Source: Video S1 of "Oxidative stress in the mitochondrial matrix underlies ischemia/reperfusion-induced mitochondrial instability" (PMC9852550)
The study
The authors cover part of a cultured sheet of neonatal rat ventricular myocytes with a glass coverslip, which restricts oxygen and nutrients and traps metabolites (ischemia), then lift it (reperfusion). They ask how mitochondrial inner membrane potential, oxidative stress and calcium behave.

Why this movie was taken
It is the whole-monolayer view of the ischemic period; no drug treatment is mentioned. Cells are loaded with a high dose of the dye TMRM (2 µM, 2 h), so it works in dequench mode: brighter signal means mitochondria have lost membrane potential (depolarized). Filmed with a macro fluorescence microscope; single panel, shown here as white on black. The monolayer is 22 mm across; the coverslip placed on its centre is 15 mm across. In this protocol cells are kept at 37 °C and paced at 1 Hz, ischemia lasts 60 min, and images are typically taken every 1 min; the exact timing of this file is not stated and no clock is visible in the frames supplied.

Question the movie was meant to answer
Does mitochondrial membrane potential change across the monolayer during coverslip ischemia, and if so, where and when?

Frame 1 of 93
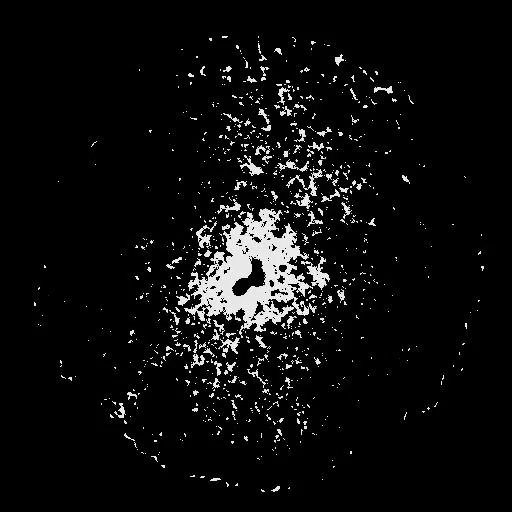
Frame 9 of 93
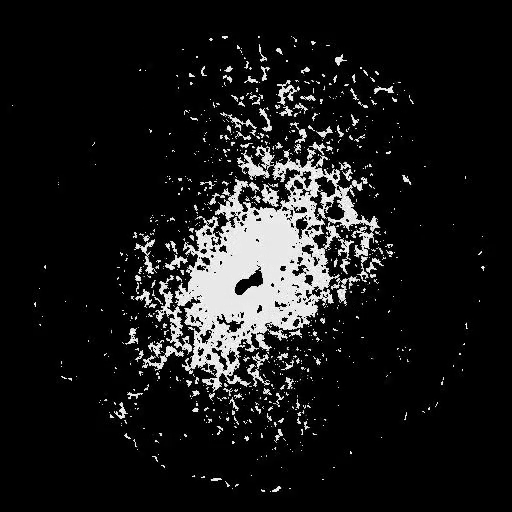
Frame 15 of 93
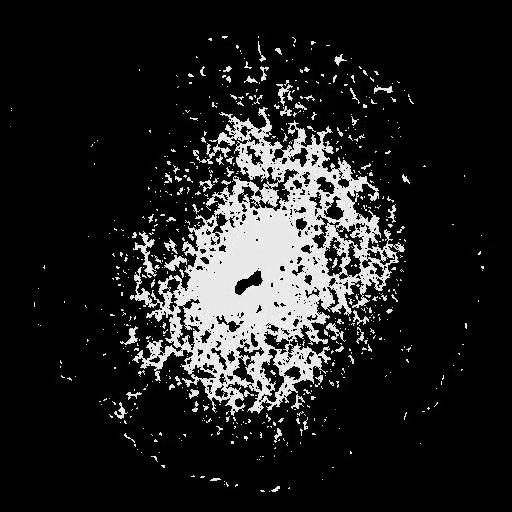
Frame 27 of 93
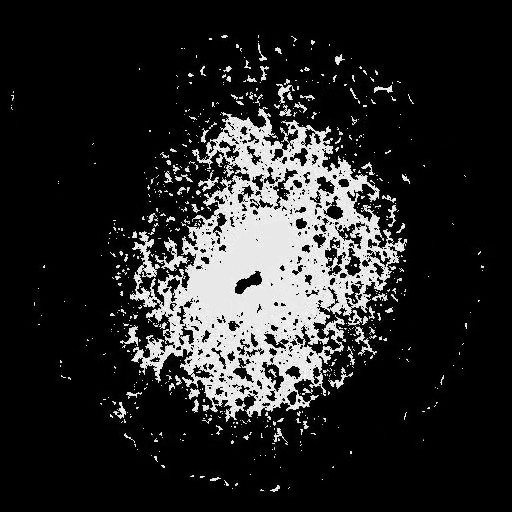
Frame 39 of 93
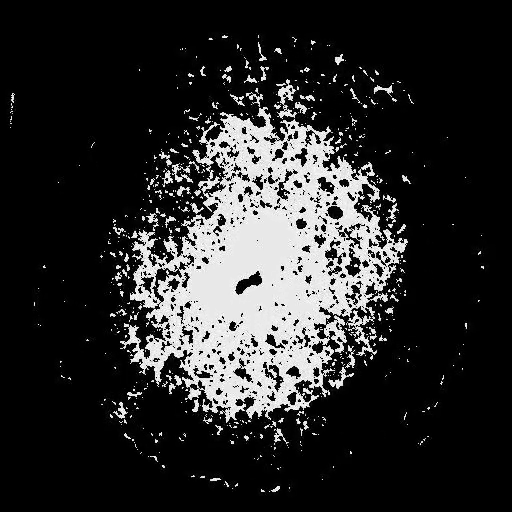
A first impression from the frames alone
TMRM dequench rises from centre to edge, fast at first and then as a long slow infill. Seen: a central patch of about 5-6 mm at frame 1 expands to nearly the full 14-15 mm footprint by about frame 15-27. Filling then continues at a much lower rate to frame 93, with no broad reversal. Known: dequench-mode TMRM brightens when mitochondria lose potential, and oxygen under a cover should run out first where it is farthest from fresh medium. Inference: the early phase may be respiratory failure following the oxygen gradient. The slow phase may be cells held up for a time by reversed ATP synthase and glycolytic ATP, or dye slowly moving from matrix to cytosol and crossing a fixed cutoff. A two-stage loss of potential would be mechanistically informative, but a near-binary display can mimic one.

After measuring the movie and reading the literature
Covered heart cells brighten fast, then slowly
In one movie of a partly covered heart-cell sheet, the signal for lost mitochondrial voltage sweeps from centre to edge in about five minutes and then fills in slowly for the rest of the half hour, though the black-and-white display cannot show how much voltage each cell lost.

What went unsettled comes first. This is one monolayer, shown almost in black and white, so no cell's voltage course can be read. No oxygen map, oligomycin, glycolysis inhibitor or FCCP calibration exists for it. And confocal TMRM in 2 of 2 plotted central cells falls gradually, with no obvious step in the first five minutes (Fig 2C). The cause of either stage is untested.

The observation itself is real. A bright patch 6.5 mm wide grows to 12.0-12.5 mm by the fifth or sixth distinct image, then creeps to 14.8 mm as dark gaps fill. The 93 frames hold 32 images. By comparison with Figure 1 and the stated one image per minute, the front lasts about five minutes and the infill about 26 (inferred). The median image of steepest gain moves from 3 near the centre to 5 at the edge, though sectors vary and 1 of 12 outer sectors peaks late. All 60 of 60 sector-rings slow more than threefold and keep rising. Uncovered cells beyond about 8.5 mm do not brighten, so lamp or threshold drift is excluded.

Could the cutoff create two stages from one? A fast step plus slow ramp fits better than one delayed exponential under 4 of 4 assumed brightness spreads, and better than one exponential with staggered onset. Against this, the size of the slowdown depends on the assumed spread and is erratic under the heaviest-tailed one, and two cell groups with different onset were not modelled. Two components are favoured, not proven. Late pixels switching on beside bright ones mean nothing: simulations without spread do so too.

The paper's pH trace drops within 3-5 min and then drifts (Fig S2), matching the front; acid effects on the dye and dye redistribution both remain open. In kidney cells a coverslip gives edge-to-centre oxygen and pH gradients (PMC7769172), but the oxygen gradient starts to form only at 10 min, later than this front.

The paper already reports the centre-to-edge wave, shows it at five times, describes biphasic depolarization and suggests ATP synthase reversal for the delay before collapse. That collapse, about 25-36 min in Figure 2, is not the movie's second stage. What remains is a measured split of the slow first phase, in one thresholded movie, and the earlier paper cited for the phases could not be read. It is a prompt to plot the raw data.

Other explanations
1. One time course plus a fixed cutoff, with varied starting brightness or onset, mimics two stages. Against: fits above; simulated slow exponential gives early/late ratios of 2.0-4.1, observed 4.7-6.3; simulated fast exponential stops filling. For: with a Cauchy spread the ratio runs from 0.4 to 14.8 across rings; and two cell groups with different onset were not modelled. About 0.2.

2. Slow infill is dye redistribution or altered dye fluorescence, not further voltage loss. For: 2 margin streaks away from the covered cells grow from 0 to 135 px and 0 to 68 px; the left one tracks late fill, r = 0.993, though any two slow rises correlate. Scattered light from a brightening disc would do the same. PMC3587568 shows non-mitochondrial brightening at micromolar TMRM, in neurons after 45-60 min. Against: nothing decisive. About 0.35 as a contributor.

3. Fast step is an effect of acidification on dye or plasma-membrane potential. For: Fig S2 timing and no fast step in Fig 2C. Against: pH also falls because respiration fails; single trace. About 0.3 as a contributor.

4. Illumination, focus or threshold drift. Against: uncovered cells do not brighten; no image drift. About 0.05.

5. Cell-to-cell spread along edges in the slow phase. 97-98% of late new pixels touch bright ones, but 3 of 3 simulations without spread gave about 1.0. Uninformative, neither supported nor excluded.

Contributors 2 and 3 can coexist with the best explanation, so these do not sum to one.

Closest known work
Nearest opened: PMC9852550 (the source). Same movie, wave, biphasic description and ATP synthase idea; differs in giving no kinetics for the wave. Left as new: only the measured split of its slow first phase into a front of about 5 min and a slower infill of similar size at all covered radii, in one thresholded movie.
Its reference 11 (the group's earlier paper on the two phases) was not returned by searches and not read; it might contain these kinetics.
PMC7769172 (opened): 15 mm coverslip on kidney cells, oxygen and pH gradients edge to centre; but the oxygen gradient starts to form at 10 min, later than this front, and mitochondrial voltage is not measured.
PMC9234472 (opened): anoxic adult mouse cardiomyocytes hold voltage by oligomycin-sensitive ATP synthase reversal; no spatial wave.
PMC6366697 (opened): neonatal rat myocytes, perfused simulated ischemia; monolayers reached an end point that includes signal below 50% at 15-30 min; no coverslip gradient.
PMC3587568 (opened): micromolar TMRM artefacts in neurons; no ischemia.

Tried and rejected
Edge adjacency as evidence of cell-to-cell spread: simulations without spread give the same value. On-to-off flips as repolarization: mostly one-pixel edge jitter. Global brightening: uncovered cells do not brighten. Grey levels below the cutoff as raw data: nearly all pixels are near black or white. Margin streaks as an independent readout: suggestive only. Videos S2 and S5 as replicates: different assays. Link functions for the early/late ratio: probit 4.7-6.3, logit 4.1-5.7, cloglog 7.2-9.1, loglog 3.1-4.1, identity 2.9-27.7, cauchit 0.4-14.8. Simple whole-fraction curve fits, without a shared model: two components not better in the outermost ring by double exponential (AIC -241 v -242), better by sigmoid plus line (-253). Staggered-onset single exponential: worse than two components.

